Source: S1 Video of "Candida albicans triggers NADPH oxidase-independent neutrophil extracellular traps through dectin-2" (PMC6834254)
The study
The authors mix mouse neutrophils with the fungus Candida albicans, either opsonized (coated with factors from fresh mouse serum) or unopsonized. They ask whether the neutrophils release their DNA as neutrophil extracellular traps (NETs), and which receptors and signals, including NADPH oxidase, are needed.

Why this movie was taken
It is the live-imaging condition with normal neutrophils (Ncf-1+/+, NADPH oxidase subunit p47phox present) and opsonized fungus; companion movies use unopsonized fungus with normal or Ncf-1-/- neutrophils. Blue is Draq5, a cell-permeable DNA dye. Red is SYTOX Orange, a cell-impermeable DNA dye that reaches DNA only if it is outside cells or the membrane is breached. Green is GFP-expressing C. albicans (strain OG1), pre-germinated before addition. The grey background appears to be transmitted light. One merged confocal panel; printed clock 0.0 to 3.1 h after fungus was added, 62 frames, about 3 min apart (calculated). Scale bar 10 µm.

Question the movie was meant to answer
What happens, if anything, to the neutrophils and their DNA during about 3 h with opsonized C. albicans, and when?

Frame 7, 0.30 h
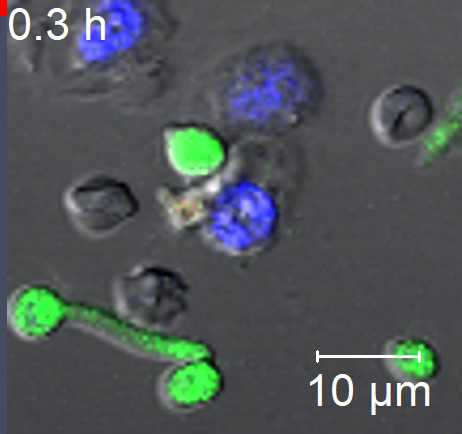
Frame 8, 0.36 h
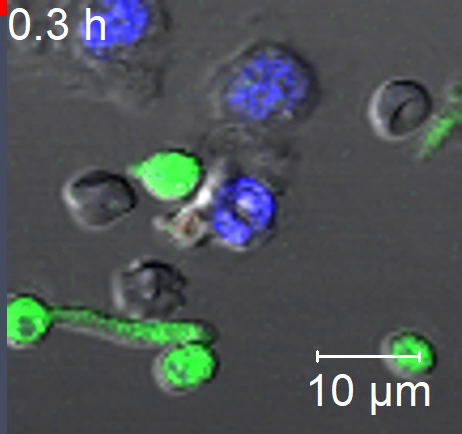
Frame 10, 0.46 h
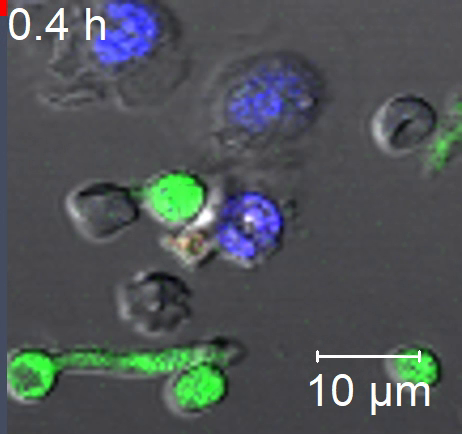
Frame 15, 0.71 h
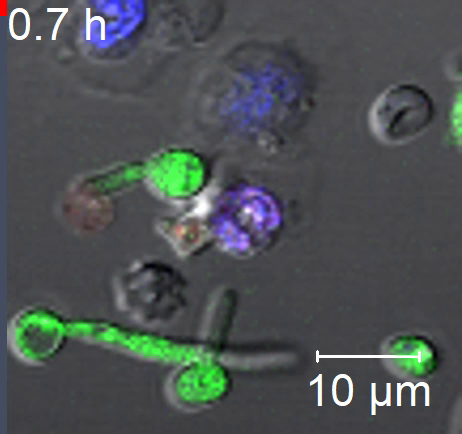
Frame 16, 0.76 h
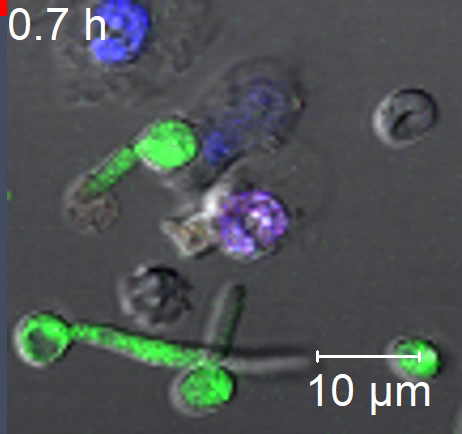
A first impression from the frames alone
Neutrophil becomes permeable long before its chromatin loosens: lysis first, DNA release last. Frames: the cell body collapses at 0.30 h and SYTOX enters from 0.36 h, yet the nucleus stays a compact ring until about 1.1 h. It then swells, passes the cell outline by 1.88 h and forms a cloud about 18-19 µm wide by 2.29 h. Established: in the usual oxidase-driven description, chromatin expands inside an intact cell and the membrane ruptures late. Inference: this DNA release happened in a cell that was already dead or dying, by proteases, fungal damage or passive unfolding, and may not be a programmed NET. SYTOX positivity and NET release are separated by more than an hour in the same cell.

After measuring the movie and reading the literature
Dying neutrophil leaks first, spills DNA later
In three of three mouse neutrophils followed while touching Candida, one per movie, a dye kept out by healthy membranes stained the nucleus at least 1.2 hours before the DNA area had doubled; what causes the leak is untested.

Tests that would decide cause are missing: there is no fungus-free movie, z-stack, calcium or citrullination marker, or inhibitor movie. What follows concerns order only, in three cells.

A neutrophil dying by the textbook oxidase-driven NET route loosens its chromatin inside a closed cell and bursts at the end. The neutrophil followed here does not look like that. It grips and partly ingests opsonized Candida in the first quarter hour. Between 0.25 and 0.30 h it shrinks and the ingested fungus abruptly loses its GFP. From 0.36 h SYTOX Orange begins to stain its nucleus and stays above baseline, while two neighbours remain flat. Nuclear area stays near 23 µm2 until about 1.0 h, doubles at 1.58 h, is fivefold at 1.88 h, then spreads into a cloud about 19 µm wide. The first reader's observation is confirmed.

'Lysis' goes further than the pixels. Dye uptake took about an hour to saturate, suggesting a slow leak, and a faint round outline persisted outside the nucleus. From half-maximal dye, the lag to first swelling is only about 0.1 h. Whether the cell was dead, or the release unprogrammed, cannot be told.

The order holds in 3 of 3 followed cells, one per movie. With unopsonized fungus, a normal neutrophil is bright by 0.71-0.76 h at about 32 µm2 and reaches 88 µm2 at 3.1 h; an Ncf-1-/- neutrophil goes from 27 to 58 µm2. A fourth contacted cell turns dye-positive late and does not swell before the movie ends. Against a clean 'leak first' story, in two of the three the lobes merge within one or two frames of dye entry, and their area before dye could not be measured. One of three uncontacted neutrophils also slowly took up dye, so imaging stress or spontaneous death may contribute.

The source paper prints this sequence in Figure 2C but, in the passages read, gives no order or timing. Its electron micrographs mark envelope breakdown at 1 h and membrane rupture at 2 h in other cells.

The nearest precedent is live imaging of ionomycin-treated neutrophils, dye-permeable within 15 min and leaking DNA over three hours, unlike PMA. Others measured expansion first and rupture last. Candidalysin is a plausible, untested cause. A key study ordering NETosis events, Candida included, could not be opened. What remains new is small: the known permeabilization-first order, seen in three neutrophils with living Candida.

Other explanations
Rivals overlap; probabilities do not sum to one.
1. Chromatin loosening begins before or with dye entry but is invisible as area. About 40%. For: in 2 of 3 cells (S2, S3) lobes fuse within 1-2 frames of dye entry, and pre-dye area is unmeasured there; source EM shows disrupted nuclear envelope by 1 h. Against: in the main cell area and ring shape are roughly unchanged for about 0.6-0.7 h after dye onset. Texture measurement was too noisy to test it.
2. Fungal membrane damage, for example candidalysin with calcium-driven PAD4. About 25% as cause of the leak, untested. For: pre-germinated hyphae; candidalysin is reported to permeabilize neutrophils and give compact NET-like structures; a neighbouring red cell fades where a hyphal tip touches it at 0.61-0.76 h (supplied frames). Against: the fungus ingested by 0.30 h had barely germinated.
3. Light damage, dye toxicity or spontaneous death. About 20% as contributor. For: 1 of 3 neutrophils without visible fungal contact (S2, bottom) slowly becomes SYTOX-positive from about 1.5 h (red 6 to 108) without visible swelling. Against: the other 2 (S3 round cell; main top-left) stay negative for 3 h.
4. Display artefact, bleed-through or focus. Under 5%: neighbours flat while this nucleus rises for an hour.
5. Passive unfolding of a necrotic nucleus by released proteases. About 25%; a mechanism within the best reading, not separable without inhibitors.

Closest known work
Nearest: PMC5423591 (opened by passages). Time-lapse confocal: after ionomycin, neutrophil membranes become porous to propidium iodide within 15 min and DNA leaks out slowly over 3 h; with PMA nuclear swelling comes first. Same: impermeant dye first, DNA release later, live. Differs: soluble ionophore. Left as new: only that 3 of 3 followed mouse neutrophils show this order with living Candida, one without p47phox.
PMC6138659 (opened): the opposite order: chromatin expands at 56 min, rupture and release at 116 min.
PMC10626426 (opened): candidalysin causes calcium influx, SYTOX uptake and compact NET-like structures; SYTOX-positive neutrophils reported still functional, which speaks against reading dye entry as death. No single-cell lag found in the passages read.
PMC5095114 (opened): separates NETosis from pore-driven leukotoxic hypercitrullination and places Candida with oxidase-driven NETosis.
PMC6046457 (opened): PAD4-independent NETs by mouse neutrophils with Candida; SYTOX by plate reader or images, no order found in the passages read.
PMC7502743 (opened): letter on Thiam et al. 2020, which ordered 13 NETosis events, Candida among the stimuli. The original (PMC7132277) and review (PMC8499668) could not be opened and may already report permeabilization before DNA release (memory, a lead only).

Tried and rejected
Bleed-through or global red drift: rejected, neighbours flat. Brightness-driven area growth: half-maximum threshold gives the same order in the main cell; S2 and S3 were measured with a fixed threshold only. Texture variation as a decondensation readout: scatter 0.14-0.45, uninformative. Half-maximum area after about 2.0 h fails because the cloud fades. S2 bottom cell: mask caught part of it beside the scale bar, so only its colour was used. S3 bottom cell: cut by the frame edge, area not used. S2 upper-right cell: tracking failed. Specificity to opsonized fungus: rejected, the order occurs in S2 and S3. My earlier wording '0.75 h or more before bulk swelling' was dropped: in S2, bright dye to 1.25x area is only about 0.6 h.

